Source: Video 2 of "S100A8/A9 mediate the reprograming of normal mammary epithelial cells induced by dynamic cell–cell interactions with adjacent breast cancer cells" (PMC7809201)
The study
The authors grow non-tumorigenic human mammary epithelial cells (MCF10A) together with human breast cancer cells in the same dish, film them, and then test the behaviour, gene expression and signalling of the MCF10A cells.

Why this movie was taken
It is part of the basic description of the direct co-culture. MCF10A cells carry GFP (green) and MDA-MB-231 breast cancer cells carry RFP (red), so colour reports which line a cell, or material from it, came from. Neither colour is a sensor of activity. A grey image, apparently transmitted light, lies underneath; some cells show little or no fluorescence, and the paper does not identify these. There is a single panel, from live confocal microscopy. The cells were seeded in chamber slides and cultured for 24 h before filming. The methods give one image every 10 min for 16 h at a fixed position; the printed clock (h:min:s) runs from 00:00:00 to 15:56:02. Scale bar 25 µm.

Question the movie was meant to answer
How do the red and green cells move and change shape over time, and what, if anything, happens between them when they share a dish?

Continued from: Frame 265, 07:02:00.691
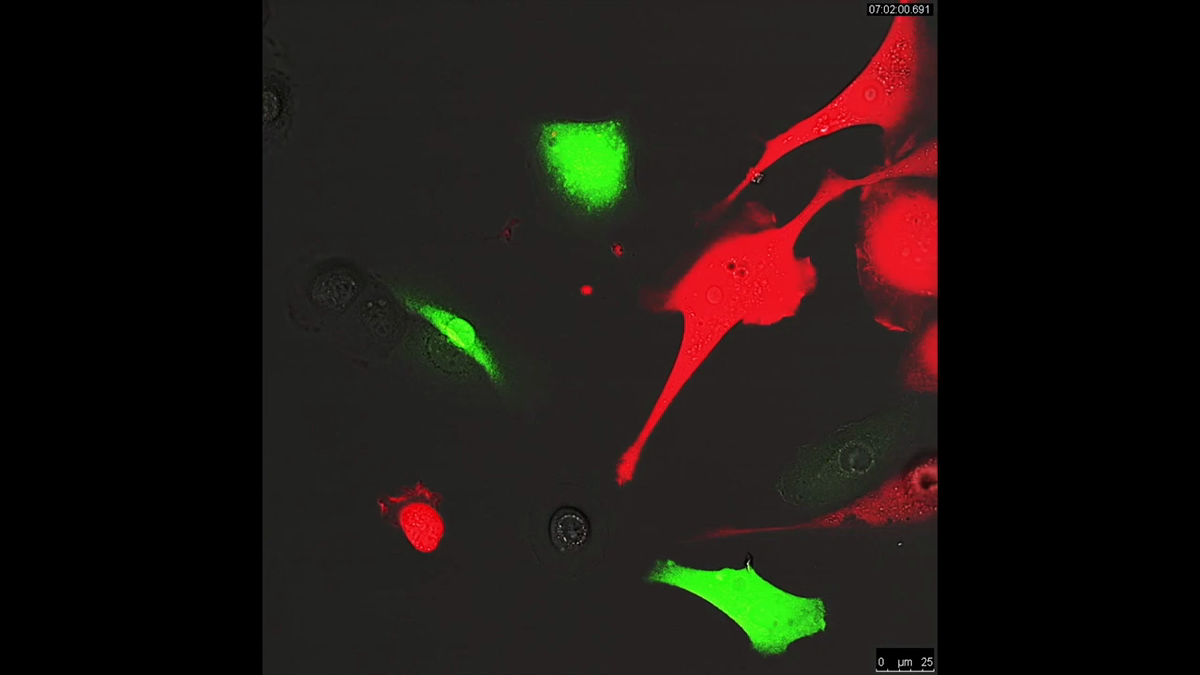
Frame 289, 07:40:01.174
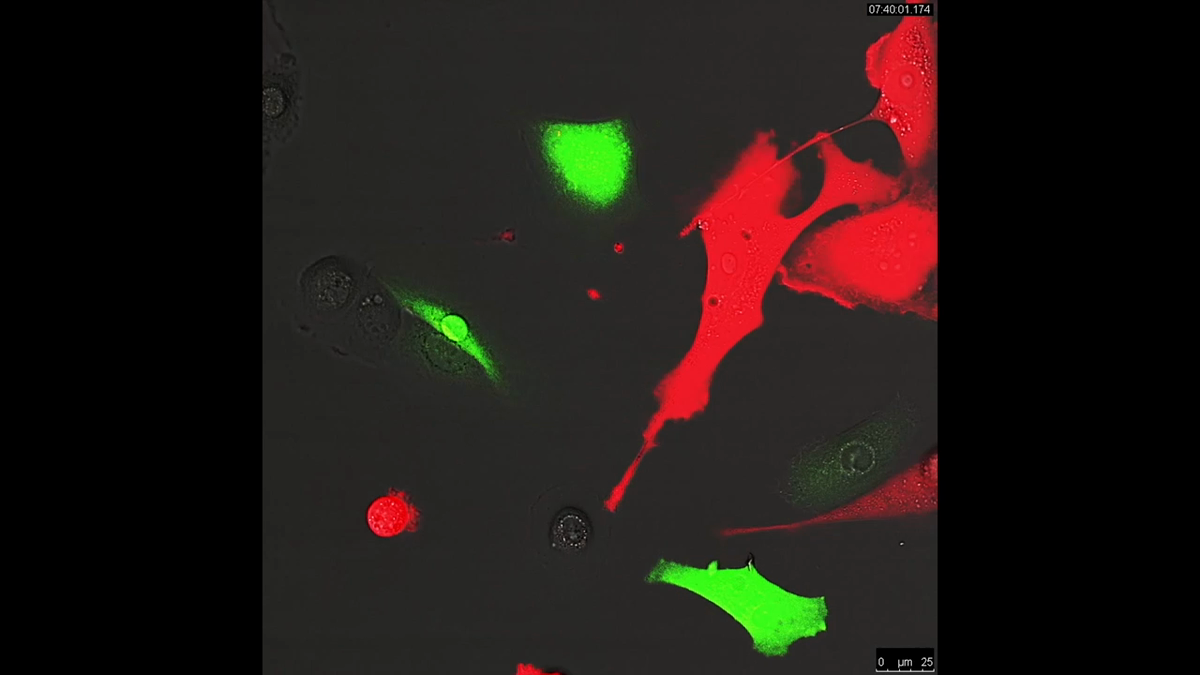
The central cancer cell is testing directions rather than migrating. Its flank lamella toward the MCF10A cells balloons out at 7:08, folds into curled ruffles by 7:14 to 7:20 and collapses, while the opposite one also withdraws. A large RFP-excluding vacuole appears near that collapsed ruffle by 7:28 and persists, so macropinocytosis is likely, although fluid uptake was not measured. New protrusions then open along its long axis: one spreads down the lower process, another up toward the neighbour, and the old upper stalk fans out between two cancer cells.

The upper neighbour's process thins to a fibre before the upper lamella extends far, so contact need not have triggered this. The lamella then passes across the fibre without stalling, weakening contact inhibition between cancer cells.

The cancer cell near the MCF10A pair stays compact and moves its ruffles to its opposite side by 7:28 without a contact, so polarity can also flip spontaneously.

The MCF10A cells stay put, and the free RFP-bearing remnants remain outside them.

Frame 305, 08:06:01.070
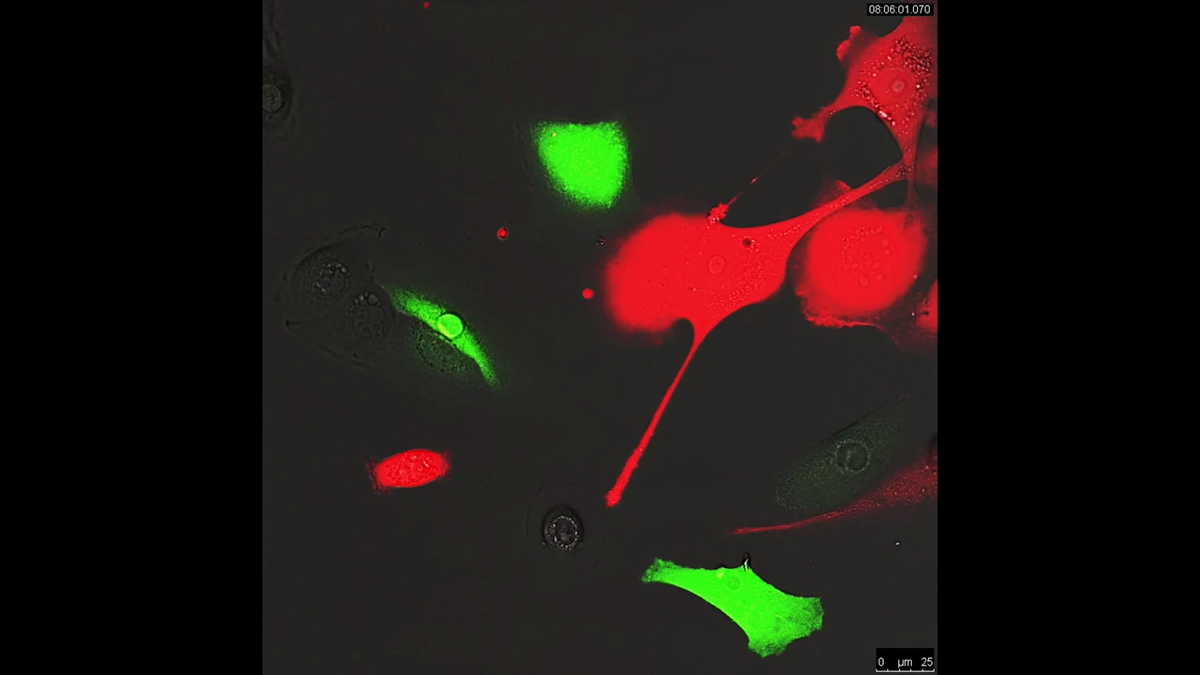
The central cancer cell concentrates most of its protrusion on one side, facing the MCF10A cells. Its upper lamella curls and collapses from 7:44, and the swelling along its lower process draws in. A small ruffle at 7:52 then fans into a lamella about 30 µm long by 8:06, probably through branched-actin growth, while the other arms thin into stalks still anchored at their tips. The nucleus barely follows, so this is front expansion more than migration. The ruffle starts as the opposite flank touches the right-hand cancer cell, which has a smoother edge and a gap there by 8:06. That fits contact inhibition, but spontaneous switching remains possible.

The second small cancer cell, now below the pair, elongates and moves nearer without contact. The unlabelled daughters spread wider margins, as expected after mitosis.

One free remnant loses its RFP between 7:46 and 7:50, leaving a dark granule in place while the other beads keep theirs. Loss within minutes points to rupture and leakage, as described for migrasomes (PMC9023195), rather than uptake, since it lies outside any MCF10A cell.

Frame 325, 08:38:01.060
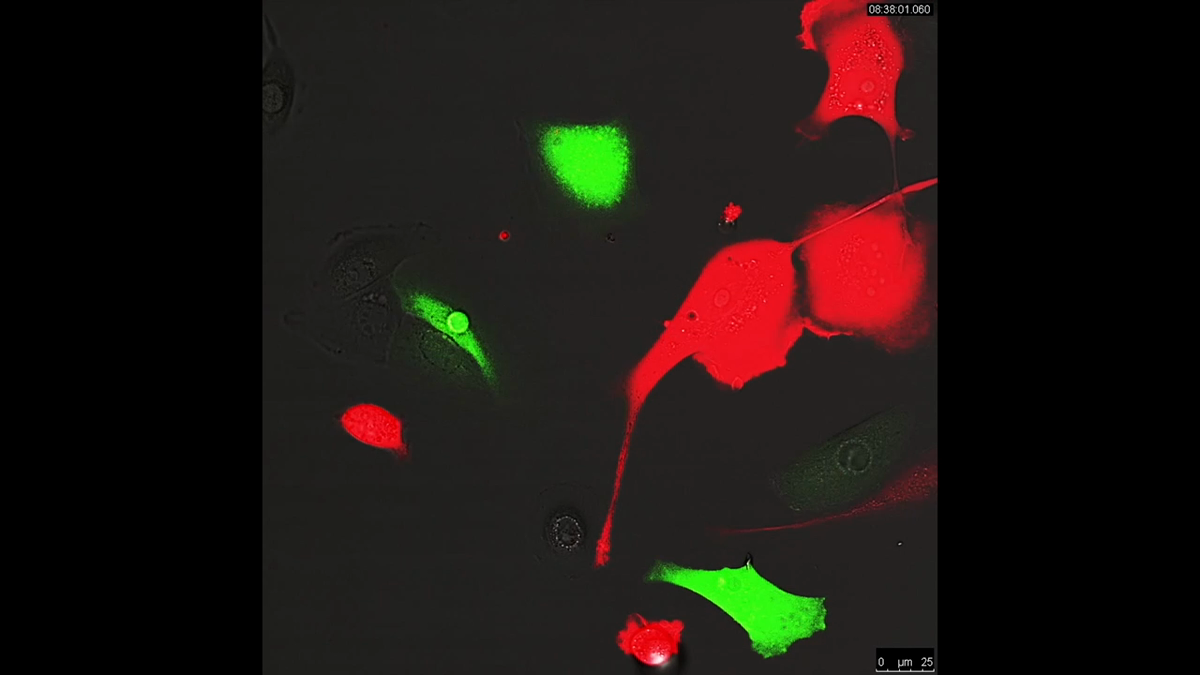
The central cancer cell abandons the front facing the MCF10A cells without touching one. Its lamella curls and collapses between 8:10 and 8:22, leaving new RFP-excluding vacuoles near the inner edge, which supports macropinocytosis. From 8:22 protrusion restarts on the opposite flank. It meets the right-hand cancer cell at about 8:26, the gap partly reopens, and a broad lamella spreads beside that contact. The lower process thickens at its base and its tip advances nearly 30 µm, so Rac-driven assembly probably moved there.

One RFP bead travels with the retracting edge to the cell's margin, suggesting a hidden tether and possible recapture by a cancer cell. The fibre from the upper neighbour breaks by 8:14, stranding a fresh RFP-bearing cluster together with the dark granules it carried. No MCF10A uptake is evident.

The second small cancer cell rounds, moves its ruffles and crawls toward the unlabelled daughters. A refractile cancer cell, probably the one that touched the lower MCF10A cell earlier, crawls back toward it from about 8:26, so far without contact. The MCF10A cells barely move.

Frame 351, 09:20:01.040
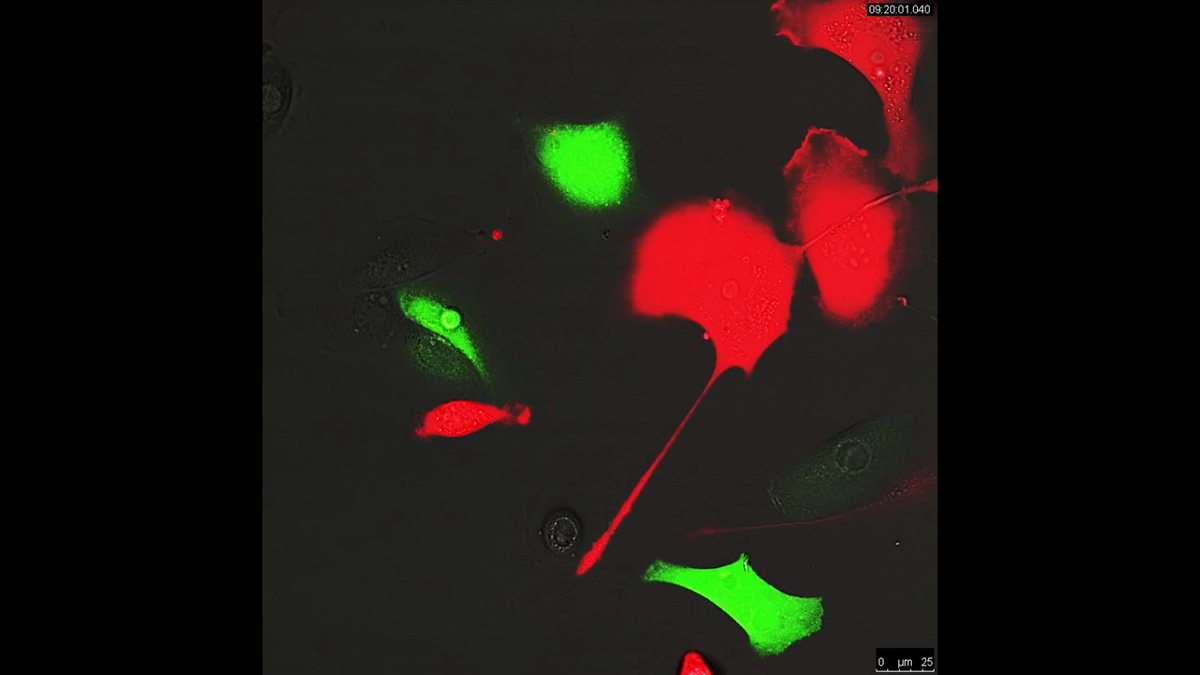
The central cancer cell flips its front again, back toward the polygonal MCF10A cell. Its opposite lamella and the bulk of its lower process draw in by 8:52, and the process pulls straight between the body and a tip that still holds, as expected under myosin tension. After a pause with concave flanks, a faint lamella appears by 9:12 and fans out roughly 30 µm by 9:20, probably by branched-actin growth. It stops short of the MCF10A cell but reaches or overruns the free RFP-bearing remnant cluster, so a cancer cell may recapture this material. The dark vacuoles disappear early, consistent with macropinosomes shrinking.

The right-hand cancer cell polarises away from its lower side behind a ruffled lamella, starting by 8:44. Contact inhibition is plausible, but its lamella passes the stalk without stalling.

The second small cancer cell rounds, then lengthens below the MCF10A pair. The refractile one moves along the lower MCF10A cell from about 8:58, keeping a narrow gap, narrows by 9:12 and mostly leaves view. The lower cancer cell's body has largely crawled out of the field, leaving a thinning process along the dimly GFP-bearing cell and ending hours of side-by-side contact. The MCF10A cells hardly respond, and no uptake by them is evident.

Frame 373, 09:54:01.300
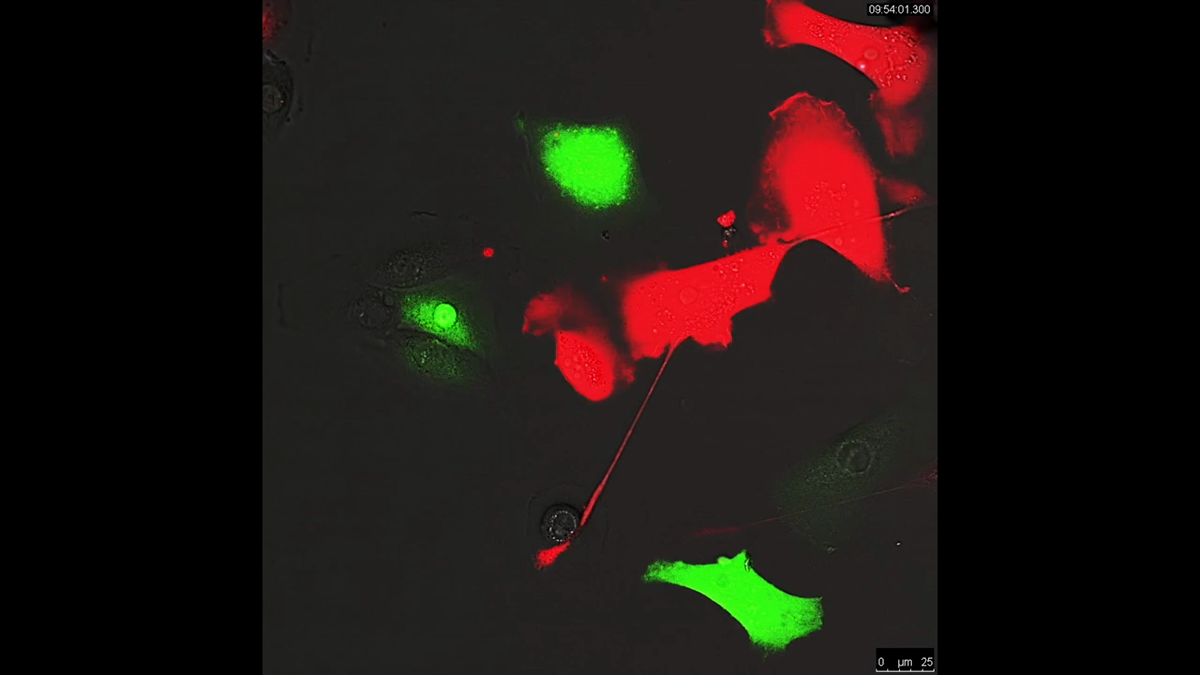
The central cancer cell again drops its front toward the polygonal MCF10A cell without touching it. Between 9:26 and 9:36 its lamella crumples into curled dorsal ruffles and collapses. By 9:44 the RFP-bearing cluster lies free beyond the smooth edge, with dark granules attached, so the recapture I suggested did not happen.

Branched-actin assembly has probably moved to another end, where a ruffle at 9:44 becomes a lamella facing the small cancer cell. That cell released its rear by 9:30 and crawled roughly 60 µm from below the MCF10A pair. Their ruffles come together at about 9:48. By 9:54 the small cell protrudes mainly on its far side and the central front is blunt, which fits contact inhibition between cancer cells, although a few minutes cannot prove it.

The long process thins to a thread while its tip advances around the rounded unlabelled body, so the tip is still protruding locally. In the pair, the brighter MCF10A cell draws in its tail, broadens and dims, probably flattening. No uptake is evident.

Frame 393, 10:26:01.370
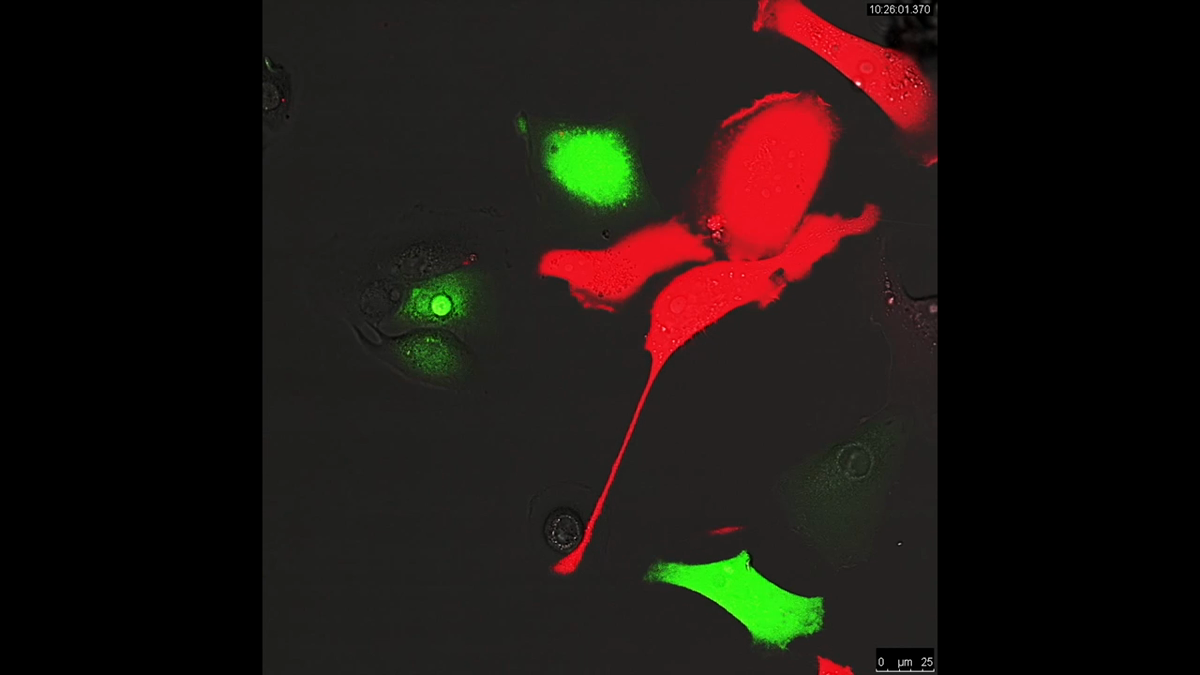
The central cancer cell's recoil from the small cancer cell now looks more like contact inhibition, but it does not last. By 10:00 its contacted edge is smooth and a broad lamella opens on another flank. That lamella peaks near 10:06 and is gone by 10:16, while the lower thread thickens into a cable and the upper stalk broadens and ruffles. Cytoplasm and actin assembly have probably shifted to the cell's two anchored ends.

The small cell rounds by 10:06, then extends back past the central cell to the remnant cluster, so the repulsion sets no lasting direction. The right-hand cancer cell loses its lower tail, spreads a lamella sideways and shifts roughly 20 µm toward the polygonal MCF10A cell. Its edge now reaches the cluster, reopening the possibility of recapture.

The dimly GFP-bearing cell spreads over the line the lower cancer cell has vacated, perhaps because a boundary has been released. That cancer cell's thin process breaks up, leaving an RFP-bearing fragment near the lower MCF10A cell.

The bead beside the MCF10A pair moves to the upper unlabelled neighbour's margin and becomes a faint sliver beside a refractile granule. Capture by that cell is possible, though its internal position is unproven. A dim cell entering nearby carries RFP-like puncta of unknown origin.

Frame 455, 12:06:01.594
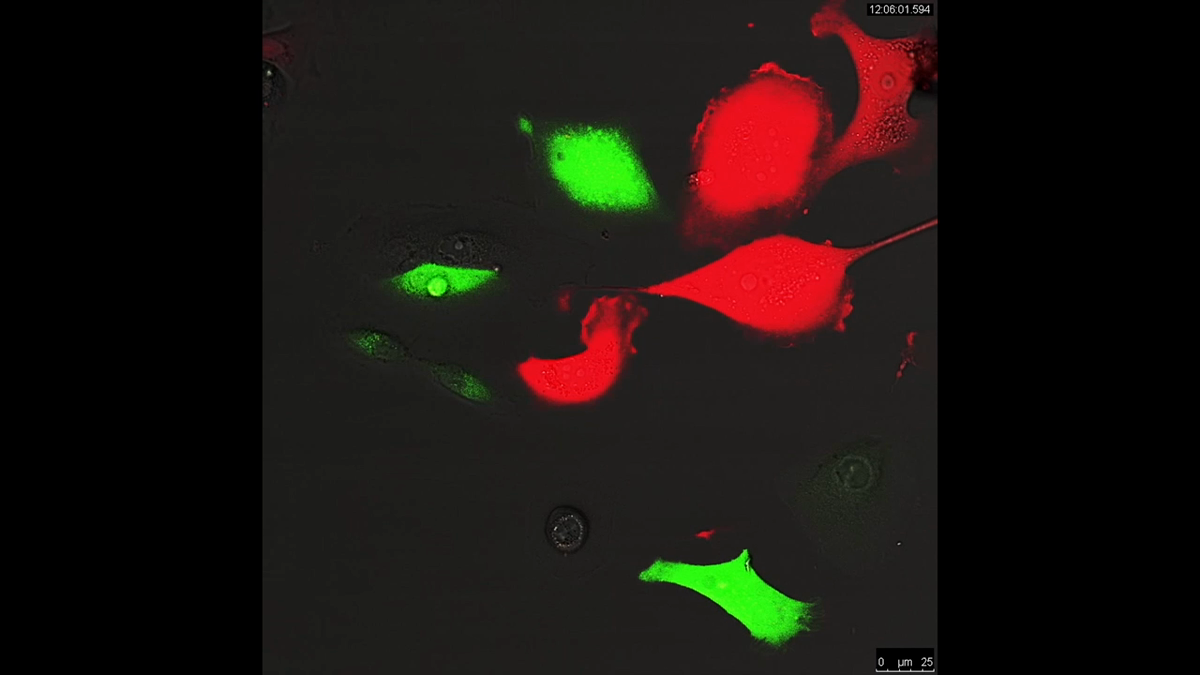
The lower MCF10A cell of the pair divides, the clearest activity yet from this largely stationary line. It draws in its margin by about 10:30, furrows at 10:54, and by 10:56 two rounded daughters sit together; both then flatten and crawl apart, sharing the GFP. A thin strand still joins them at 12:06, probably a cytokinetic bridge awaiting abscission. The brighter MCF10A cell narrows into a spindle beside its unlabelled neighbour.

The central cancer cell's nucleus advances about 45 µm away from its lower anchor by 11:00, stretching the thread. The tip lets go between 11:06 and 11:12 and the thread is drawn in, as expected when tension exceeds adhesion. A new front toward the MCF10A pair then spreads and collapses after 11:44 without reaching it, leaving a fibre and a fresh RFP-bearing fragment. The small cancer cell ruffles toward this fibre.

The older RFP-bearing cluster now travels with the large upper cancer cell, strengthening recapture, although internalisation is unproven. The bead that reached the unlabelled neighbour loses its RFP by about 12:00, while its refractile granule stays where that cell meets the tip of the spindle-shaped MCF10A cell. Quenching after uptake by the unlabelled cell or leakage outside it would look alike. No MCF10A uptake is evident.

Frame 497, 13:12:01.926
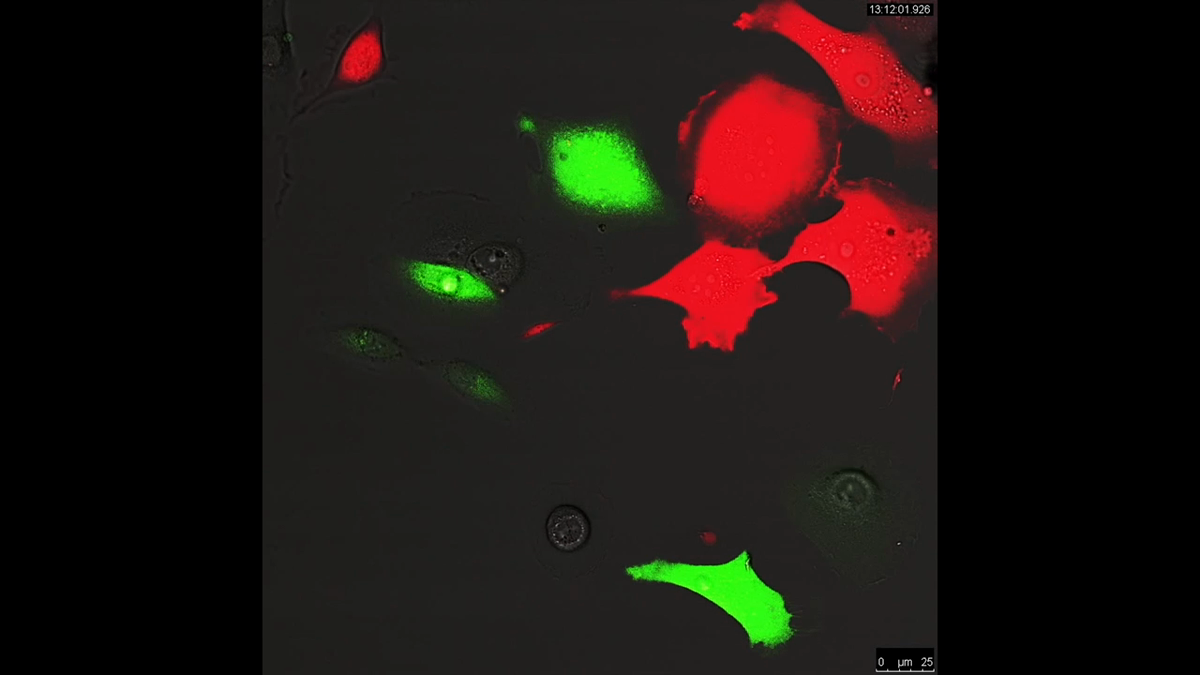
The central cancer cell turns away after the small cancer cell climbs onto its trailing fibre. The small cell's lamella crosses the fibre by 12:16, and its body follows by 12:28. The central cell's far stalk then opens into a broad front, and its nucleus travels about 45 µm over the interval, most of it after 12:22. This fits contact inhibition, although ruffles already faced that way. The small cell stays against the narrowed rear and ruffles on its free lower side by 13:12, so contact has not yet separated them.

The large upper cancer cell shifts ruffles around its margin without migrating; the recaptured cluster remains at its edge. The polygonal MCF10A cell extends its near corner about 5 µm toward it.

The MCF10A daughters hardly separate and their strand persists, consistent with slow abscission. The unlabelled cell above draws together, its nucleus moving beside the spindle-shaped MCF10A cell.

The RFP-bearing fragment at the end of the fibre moves nearly 20 µm by 12:28, ending near the daughters but outside them, and a thin thread still links it toward the small cell. Another, near the lower MCF10A cell, rounds and dims, more likely leaking than being taken up.

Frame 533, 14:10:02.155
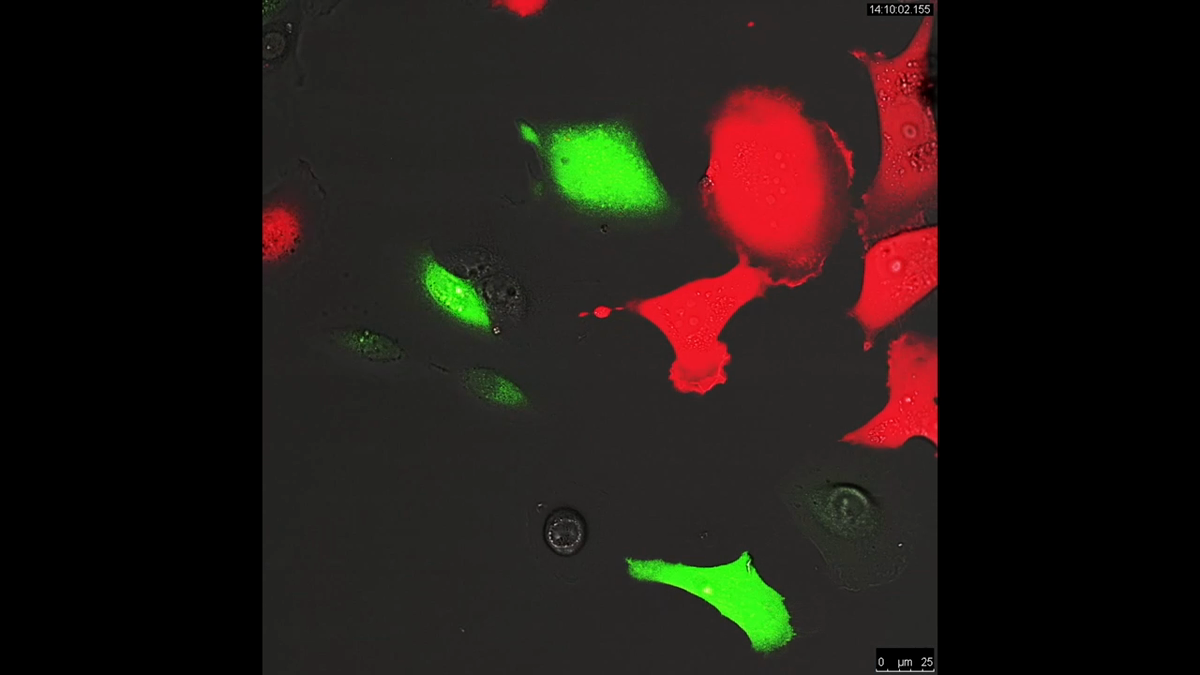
The central cancer cell breaks away from the small one. Its rear tip separates by 13:22, shortens to a spike by 13:42 and is absorbed by 13:52 as the nucleus moves off roughly 20 µm, probably under myosin tension. The small cell does not follow. It keeps three arms and extends one under the large upper cancer cell, which from 13:52 ruffles mainly into the vacated space, so nearby cancer cells still touch without clear repulsion.

Another cancer cell enters beside the dimly GFP-bearing cell at about 13:36, meets its thin margin, then turns its front away and is clear of it by 14:06. This resembles the earlier retreats from MCF10A cells, again without proof of cause.

The RFP-bearing fragment rounds up, then after 13:52 moves about 30 µm to line up with the small cell's process on a thin thread. This suggests a cancer cell is reeling it in, away from the MCF10A daughters.

Those daughters drift slightly apart, and only a short dark piece of their strand remains between them; abscission is likely, though faint ends may persist. The spindle-shaped MCF10A cell pivots against its unlabelled neighbour. The fragment near the lower MCF10A cell loses its RFP, consistent with leakage.

